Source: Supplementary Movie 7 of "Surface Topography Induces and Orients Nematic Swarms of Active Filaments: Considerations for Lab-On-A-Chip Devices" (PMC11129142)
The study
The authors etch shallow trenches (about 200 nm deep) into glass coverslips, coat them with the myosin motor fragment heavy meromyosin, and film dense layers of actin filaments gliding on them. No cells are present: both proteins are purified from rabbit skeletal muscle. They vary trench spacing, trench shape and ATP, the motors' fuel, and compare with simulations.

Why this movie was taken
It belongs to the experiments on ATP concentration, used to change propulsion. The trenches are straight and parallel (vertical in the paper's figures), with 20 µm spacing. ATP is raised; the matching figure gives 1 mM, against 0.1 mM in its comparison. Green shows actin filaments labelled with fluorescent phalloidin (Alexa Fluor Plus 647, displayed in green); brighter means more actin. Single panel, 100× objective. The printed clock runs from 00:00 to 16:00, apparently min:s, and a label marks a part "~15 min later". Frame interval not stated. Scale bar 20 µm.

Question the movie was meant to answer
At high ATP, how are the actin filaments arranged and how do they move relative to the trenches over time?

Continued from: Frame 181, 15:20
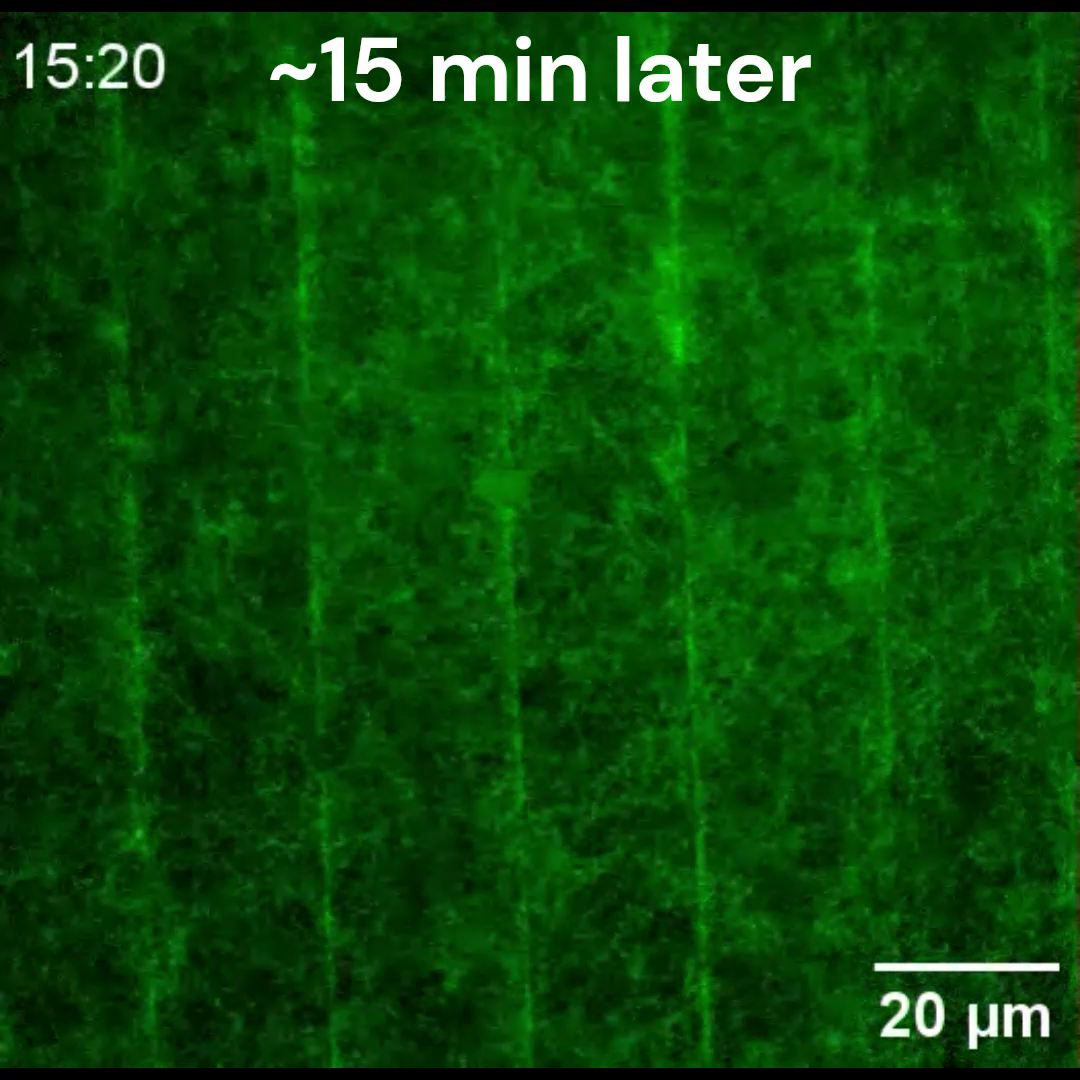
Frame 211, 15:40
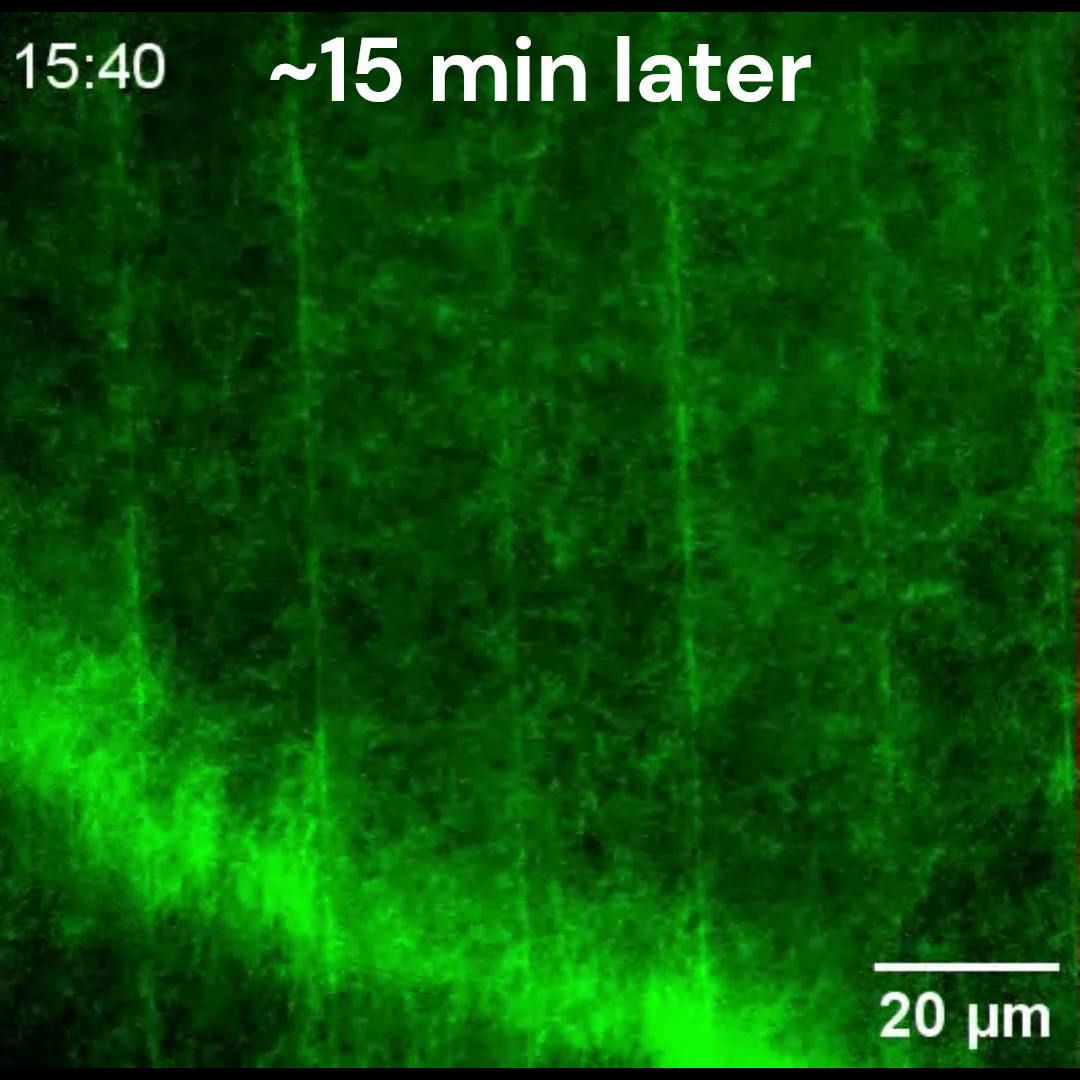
The actin filaments now move together as a dense wave that travels along the trenches. It enters from their lower ends at about 15:26, leftmost first, and by 15:40 forms an oblique band spanning several trenches and ridges. In the leftmost trench its front advances roughly 25 µm in 10 s, about 2.5 µm/s, a plausible gliding speed at high ATP. Its streaks run mostly lengthwise and its rear is sharply depleted, so it is probably a polar wave: collisions align filaments that share a heading and keep them together. Fluid carrying detached actin is less likely given this internal order.

Spikes of the front run ahead on the second and fourth walls, so walls probably steer some filaments without confining the wave to separate lanes. This gives the first readable travel direction. Filaments in the mesh had shown no lasting alignment beyond the walls, so the wave was probably assembled elsewhere and travelled into this field. In other work, actin in dense assays can switch between nematic lanes and polar waves (PMC7749307); the early trench-bound streams and this wave may be two such states of the same filaments, although the unfilmed gap hides any conversion.

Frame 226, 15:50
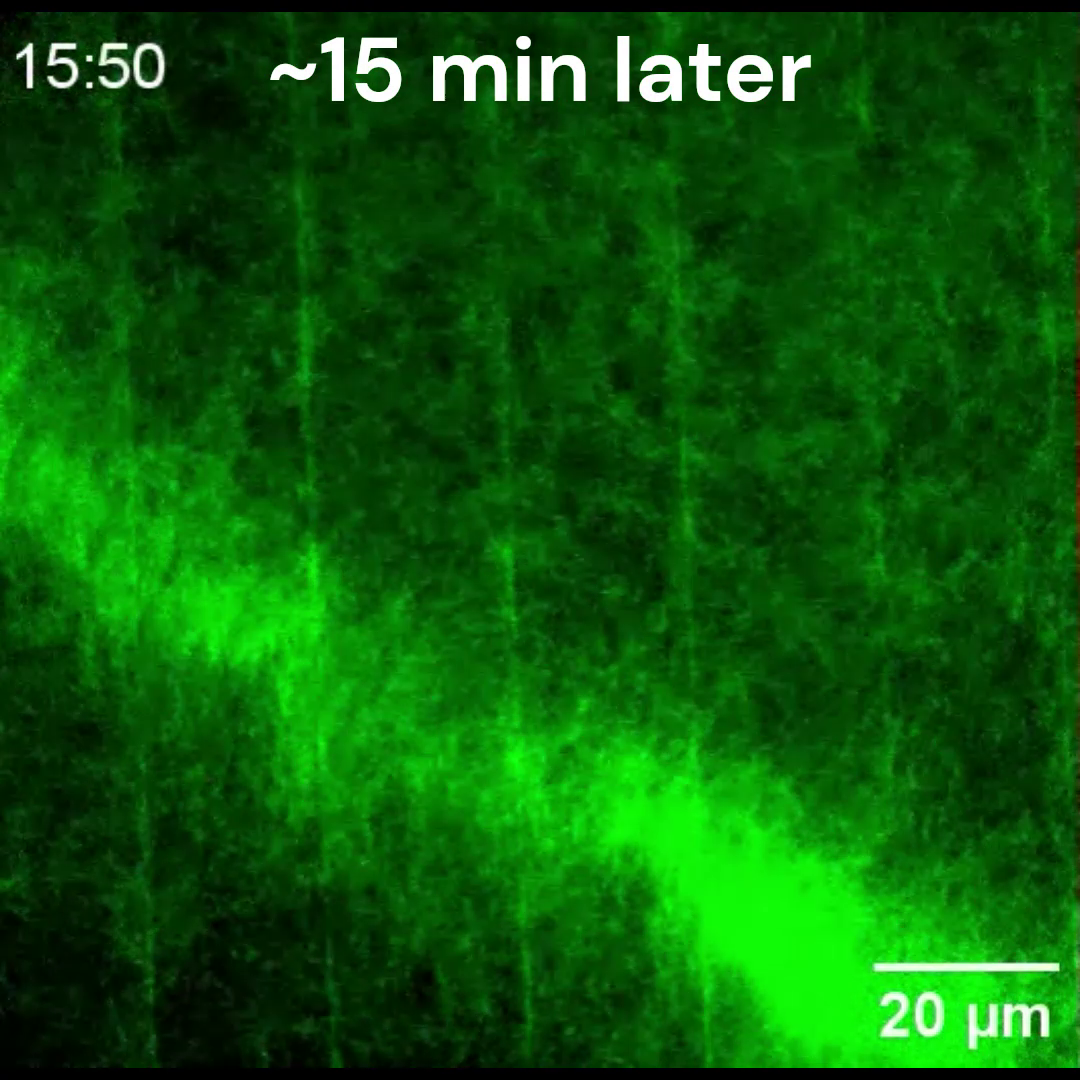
The actin wave keeps travelling as one body along the trenches, so filaments continue to share a heading as motors push them. Its front climbs about 20 µm in 10 s along the second and fourth walls, roughly 2 µm/s, and faster at the left, close to 3 µm/s, so the left side gains about 10 µm on the right and the band steepens. A step in the front stays on the second wall as it advances, and the shoulder near the fourth wall also moves almost straight along the trench. Both argue for lengthwise travel rather than sideways sweep.

Filaments are unevenly shared within the wave. It dilutes on the left and between the second and third walls, while a saturated mass enters farther right and spans the fourth wall without a break. The step suggests a wall can locally limit sideways mixing, but walls do not split the wave into lanes. Behind it the mesh is sparse, with thin tracks of actin on the walls, probably stragglers held by wall guidance while the main body moves on.

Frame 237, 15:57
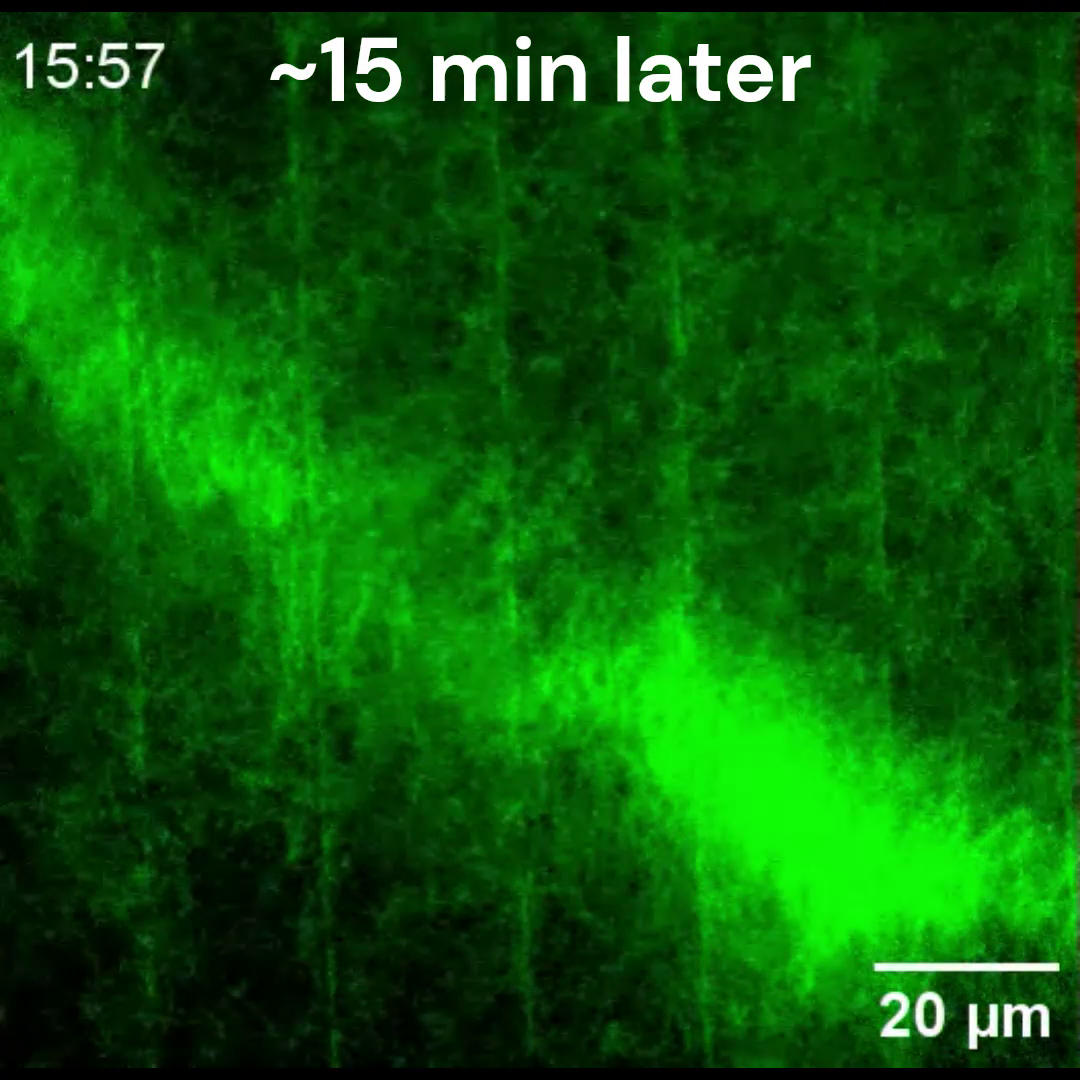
The actin wave largely keeps its shape while motors carry it along the trenches. Its front advances at roughly 2 µm/s near the second and fourth walls and about 2.5 µm/s in the leftmost trench, yet the left front's lead over the fourth wall stays near 30 µm, so steepening has slowed. The slant therefore records two things: the right side entered later, and the left side moved faster until now. The close speeds fit filaments that mostly share one heading, although single filaments cannot be followed.

The rear of the saturated mass is now in view, with sparse mesh behind it. The mass is therefore a finite packet, about 25 to 30 µm long within a trench or ridge, and not an endless stream. Collisions probably keep its filaments aligned, while those that lag trail as lengthwise streaks, clearest near the second wall.

The packet spans the fourth and fifth walls. By 15:57 a narrow tip leads along the fourth, which could be local wall guidance, or the wave overlapping actin already on that wall; either way, walls do not set the wave's width.

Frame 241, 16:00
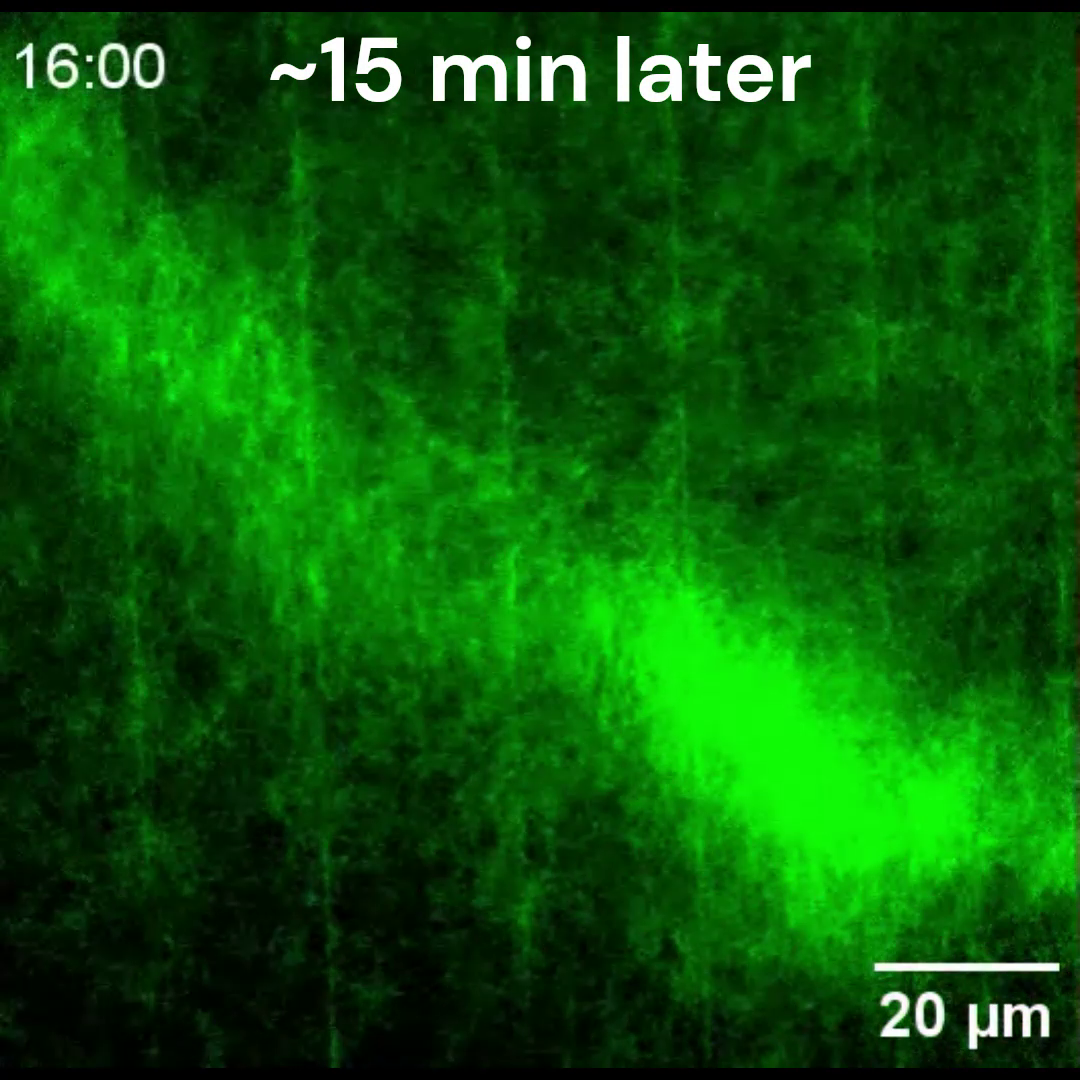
The actin wave keeps moving along the trenches, and its left part spreads out. The front climbs about 5 µm in 3 s along the fourth wall, roughly 2 µm/s, and faster in the leftmost trench, so motors are pushing steadily. There the wave lengthens from about 22 to 30 µm and its peak drops, while the total actin across it hardly changes: filaments fall behind or run ahead rather than leave. They probably differ slightly in speed or heading, or get held up; collisions slow this spreading without preventing it.

The saturated packet on the right holds together better. Its front and rear advance by similar amounts, and it stays about 30 µm long between the fourth and fifth walls, trailing lengthwise streaks. Denser filaments collide more, which may be why this part stays compact. Its front on the fourth wall has broadened toward the third, with no narrow tip left.

At high ATP in this field, walls thus hold thin, persistent tracks, while the densest actin travels as a slanted packet across several walls, following the trench direction without being confined by it. Whether the wave recurs cannot be told from this movie.

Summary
Surface-bound heavy meromyosin uses ATP to push actin filaments lengthwise; collisions can align neighbours, and trench walls can guide them. At 00:00 the filaments form dense, mostly lengthwise streams in alternate bands, probably the trench floors, with thin tracks of actin along the walls. By 00:40 the right-hand trench has lost its surplus and the leftmost is dispersing, while the central one still holds a slanted lane. That lane breaks up around 01:00, small clusters then form and disperse within seconds, and by 01:39 little of the banding is left, while the wall tracks persist with changing density. The whole field also fades smoothly throughout, mostly by bleaching. At 15:00 a poorly aligned mesh covers trenches and ridges and the tracks are frayed, though the leftmost refills over about 10 s. From about 15:26 a dense, slanted wave enters and moves along the trenches at roughly 2 to 3 µm/s, faster on its left, spanning several walls and leaving about half as much mesh behind. It is still moving at 16:00, its left part spreading and its dense right part compact. The wave is probably polar, held together by collisions. Steady travel argues against ATP exhaustion. The near-equal signal across the gap argues against large-scale detachment, if the display is unchanged; filament breakage remains possible.

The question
The movie answers partly. Actin initially follows the pattern: at 00:00 dense bands fill every other interval between walls, and after they fade the wall tracks outlast them. Later the densest actin is no longer banded. At 15:50 and 16:00 it forms an oblique packet across several walls, while its features and streaks run lengthwise, so the trenches appear to set direction without confining density. In a companion movie of similar pattern, the trench bands keep their contrast throughout its 20 s although that signal fades too, so fading alone does not erase bands. The early density changes show no consistent net direction, which fits two-way traffic without proving it; polarity and length of single filaments stay unreadable. The 13-minute gap hides how the wave arose. Other work describes nematic lanes and polar waves turning into each other (PMC7749307), a possible but unseen link. One field, with no low-ATP or unetched control in this movie, cannot show that high ATP or the trenches cause this behaviour.

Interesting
1. The wave's long axis slants across its direction of travel (15:50, 16:00). The left side entered first and also moves faster, so its lead over the fourth wall grows from about 17 µm at 15:36 to 34 µm at 16:00. I am fairly sure of lengthwise travel, but not of why the left is faster. Sparse two-colour tracer filaments and a larger field would test this, with unetched glass as control.

2. The mesh behind the wave falls to about half its brightness just before the wave arrived, while the mesh ahead loses only about 10 to 25% over the same time. Bleaching alone would not spare the mesh ahead, so the wave probably sweeps up filaments as it passes; polar clusters recruit filaments in other assays (PMC5489493). I have moderate confidence, since drift of a sparser region cannot be excluded. Tracers could show capture.

3. Wall tracks persist after the streams disperse, yet their densest stretches shift. Filaments may exchange between walls and open surface, with walls prolonging their stay. I am confident of persistence, less so of exchange. Photobleaching a stretch of wall, or tracking single filaments at different trench depths, would measure it.

